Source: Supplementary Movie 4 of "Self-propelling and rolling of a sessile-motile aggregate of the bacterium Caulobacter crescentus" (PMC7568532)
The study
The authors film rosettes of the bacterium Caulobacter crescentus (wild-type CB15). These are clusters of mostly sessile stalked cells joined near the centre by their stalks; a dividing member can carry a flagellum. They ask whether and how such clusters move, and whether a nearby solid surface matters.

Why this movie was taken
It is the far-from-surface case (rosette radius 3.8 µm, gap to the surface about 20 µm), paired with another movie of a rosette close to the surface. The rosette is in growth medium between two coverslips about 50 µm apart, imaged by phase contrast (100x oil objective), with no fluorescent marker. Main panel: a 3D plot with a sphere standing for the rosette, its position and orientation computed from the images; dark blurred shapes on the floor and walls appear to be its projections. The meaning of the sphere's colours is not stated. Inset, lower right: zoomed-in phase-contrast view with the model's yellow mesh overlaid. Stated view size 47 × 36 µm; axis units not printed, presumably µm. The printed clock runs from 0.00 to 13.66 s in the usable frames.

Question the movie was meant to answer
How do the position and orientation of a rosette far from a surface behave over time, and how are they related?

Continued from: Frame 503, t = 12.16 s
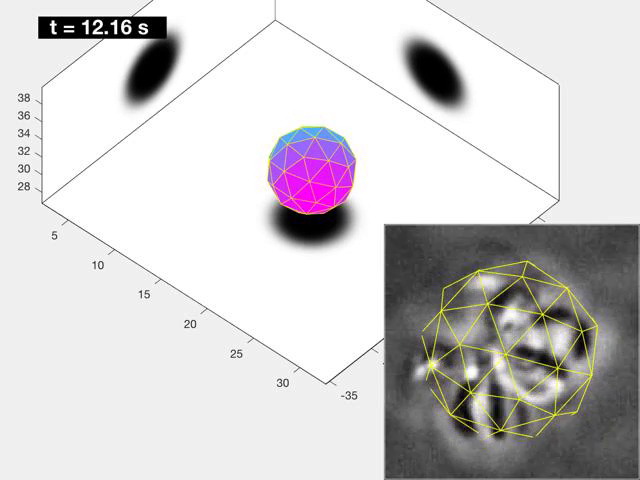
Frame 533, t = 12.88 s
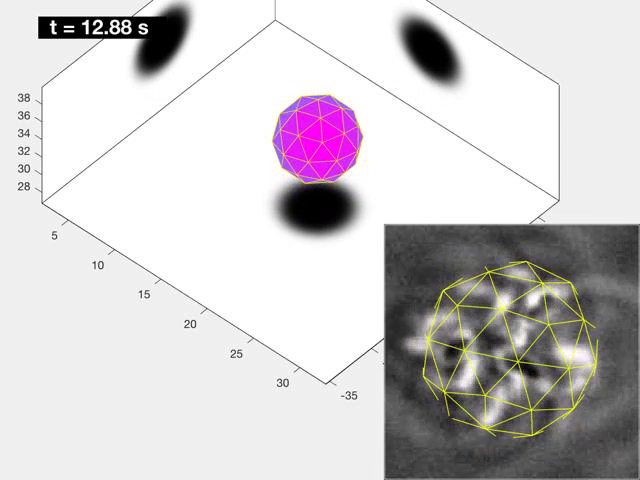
The rosette bottoms out of its fourth descent and reverses into a fifth climb faster than its own rotation can explain, so its thrust probably changed. The modelled centre sinks about 0.8 µm by 12.40 s while moving about 1 µm sideways. It then rises just over 3 µm, most of it in the last quarter second, with little sideways travel. Travel swings from a steep descent to nearly straight up, well over 100°, while the whole cluster turns by only about 55°. A push fixed to the cluster could turn no farther than the cluster does, which favours flagella reversing or handing over.

One model pole, level at first, swings up by about 40°, mainly as the climb builds, so orientation and path do change together. The climb begins about 3 s after the fourth, as that did after the third.

A dark body beyond the fitted sphere slides about 25° around the rim, becomes an end-on ring at 12.52 s, then a bright blur. Other cells also change from sharp and dark to bright and smeared, consistent with a real focus change, but the peak speed of roughly 10 µm/s rests almost wholly on inferred depth.

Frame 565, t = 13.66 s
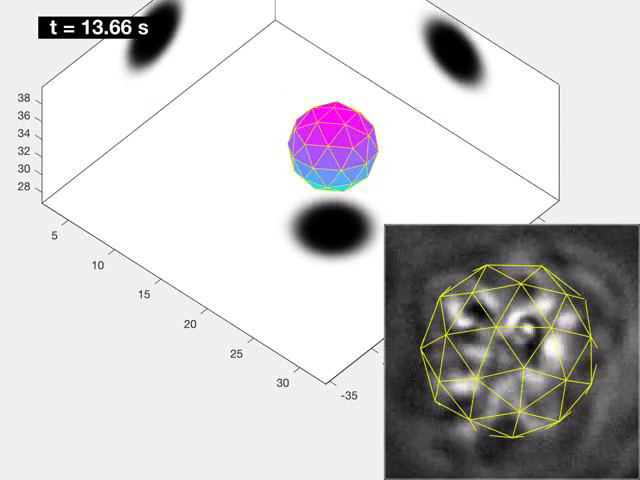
The rosette tops its fifth climb and runs on sideways while it keeps rolling. The modelled centre gains nearly 2 µm, about half of that by 13.01 s, and levels off near 13.4 s. It also travels 2–3 µm sideways, roughly 4 µm/s overall, against about 0.3 µm per axis from heat. One pole of the model tips from about 40° above horizontal to facing almost straight up, turning by about 60°, mostly after 13.15 s.

The cells turn too: a body projecting past the fitted sphere drops inside, another leaves view at the opposite rim, and an end-on ring forms near the hub.

Tops fall 2.4, 3.1, 3.4 and 2.7 s apart, whereas the cluster takes about 4.6 s per roll, so one steady push carried round by the roll does not set their timing. Several flagella fixed to the cluster, each switching on its own, would give this mixture of smooth looping and sudden changes. Between the first and last tops the cluster drifted about 7 µm, mostly along its roll axis, as in helical swimming. No flagellum was seen, and depth errors limit the path's detail.

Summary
The rosette behaves as one rigid swimmer. Its stalked cells, anchored at a common hub, turn together while the whole cluster travels along a bending three-dimensional path. One or more flagella on outer cells, perhaps dividing ones, probably supply the thrust; none is visible, so this remains an inference.

The turning first goes one way, reverses near 1.2 s, then continues as a roll about a roughly constant horizontal axis at about 80°/s, some 4.6 s per turn. Travel averages nearly 5 µm/s but ranges from about 0.5 to 11 µm/s. The centre climbs, levels off and descends repeatedly, with main tops near 1.8, 4.2, 7.3, 10.7 and 13.4 s. Lulls came near 0.9, 2.5, 5.1, 6.6, 7.9, 10.4 and 11.3 s. Both motions far exceed thermal expectation. From 0.00 to 13.66 s the rosette shifted about 6.5 µm sideways and 4.4 µm up, and stayed intact.

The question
Far from a surface, position and orientation both change continuously, but they are only loosely coupled. For about 2 s at a time, at 3.1–4.9 s and 7.3–9.1 s, the direction of travel stays fairly constant in the rosette's own frame while it turns in space, as expected for thrust fixed to the cluster. Between such spells it changes abruptly: near 6.6 s travel nearly stops and then flips by about 150° in that frame, and near 12.4 s it swings from down to up while the cluster turns only about 55°. Over the whole movie no single body-fixed direction holds, and tops recur faster than the roll. The path is therefore an irregular helix with switches, drifting mostly along the roll axis.

The cluster does not roll like a wheel: its turning is uncorrelated with the turning that its sideways travel would require. In the companion movie near the surface the same comparison gives a clear positive correlation (about 0.55, with turning some 80% of that expected for rolling), so the surface appears to add a coupling that is absent here. This rests on one rosette in each case, on modelled poses and on inferred depth.

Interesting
1. Sudden changes of direction and of turning come seconds apart. Motor switching is the likely cause: predivisional Caulobacter cells held on beads push for about 2.2 s and pull for about 1.2 s on average (PMC9568603). In choanoflagellate colonies, uncorrelated flagella likewise sum to stochastic helical swimming (PMC7616083). Confidence is moderate. Labelled flagella filmed fast would test it.

2. Travel often slows while rotation continues, even at about 135°/s near 7.9 s, but near 6.6 s both slow. Opposing flagella could cancel push without cancelling torque, whereas a joint slowdown suggests motors stopping or reversing. Depth errors could mimic some lulls; independent depth tracking would settle it.

3. Members repeatedly project beyond the fitted sphere: two long curved cells at 0.4–0.7 s, one at 2.6–3.0 s, and others at 8.6–9.0, 9.6–9.8 and 11.5–12.2 s. Some could be dividing cells carrying an active flagellum, though overlapping cells would look alike. Flagellin and membrane labels, followed through division, would show whether propulsion changes when a daughter leaves.

4. Free cells dart past near 2.9 and 3.1 s at tens of µm/s, roughly ten times the rosette's average speed, as expected for a small body with its own flagellum. The rosette's net displacement is about 8 µm although its path sums to about 60 µm, so it explores locally more than it disperses over this time. Tracking noise inflates the path length; longer tracks and a paralysed-flagellum mutant would test this.

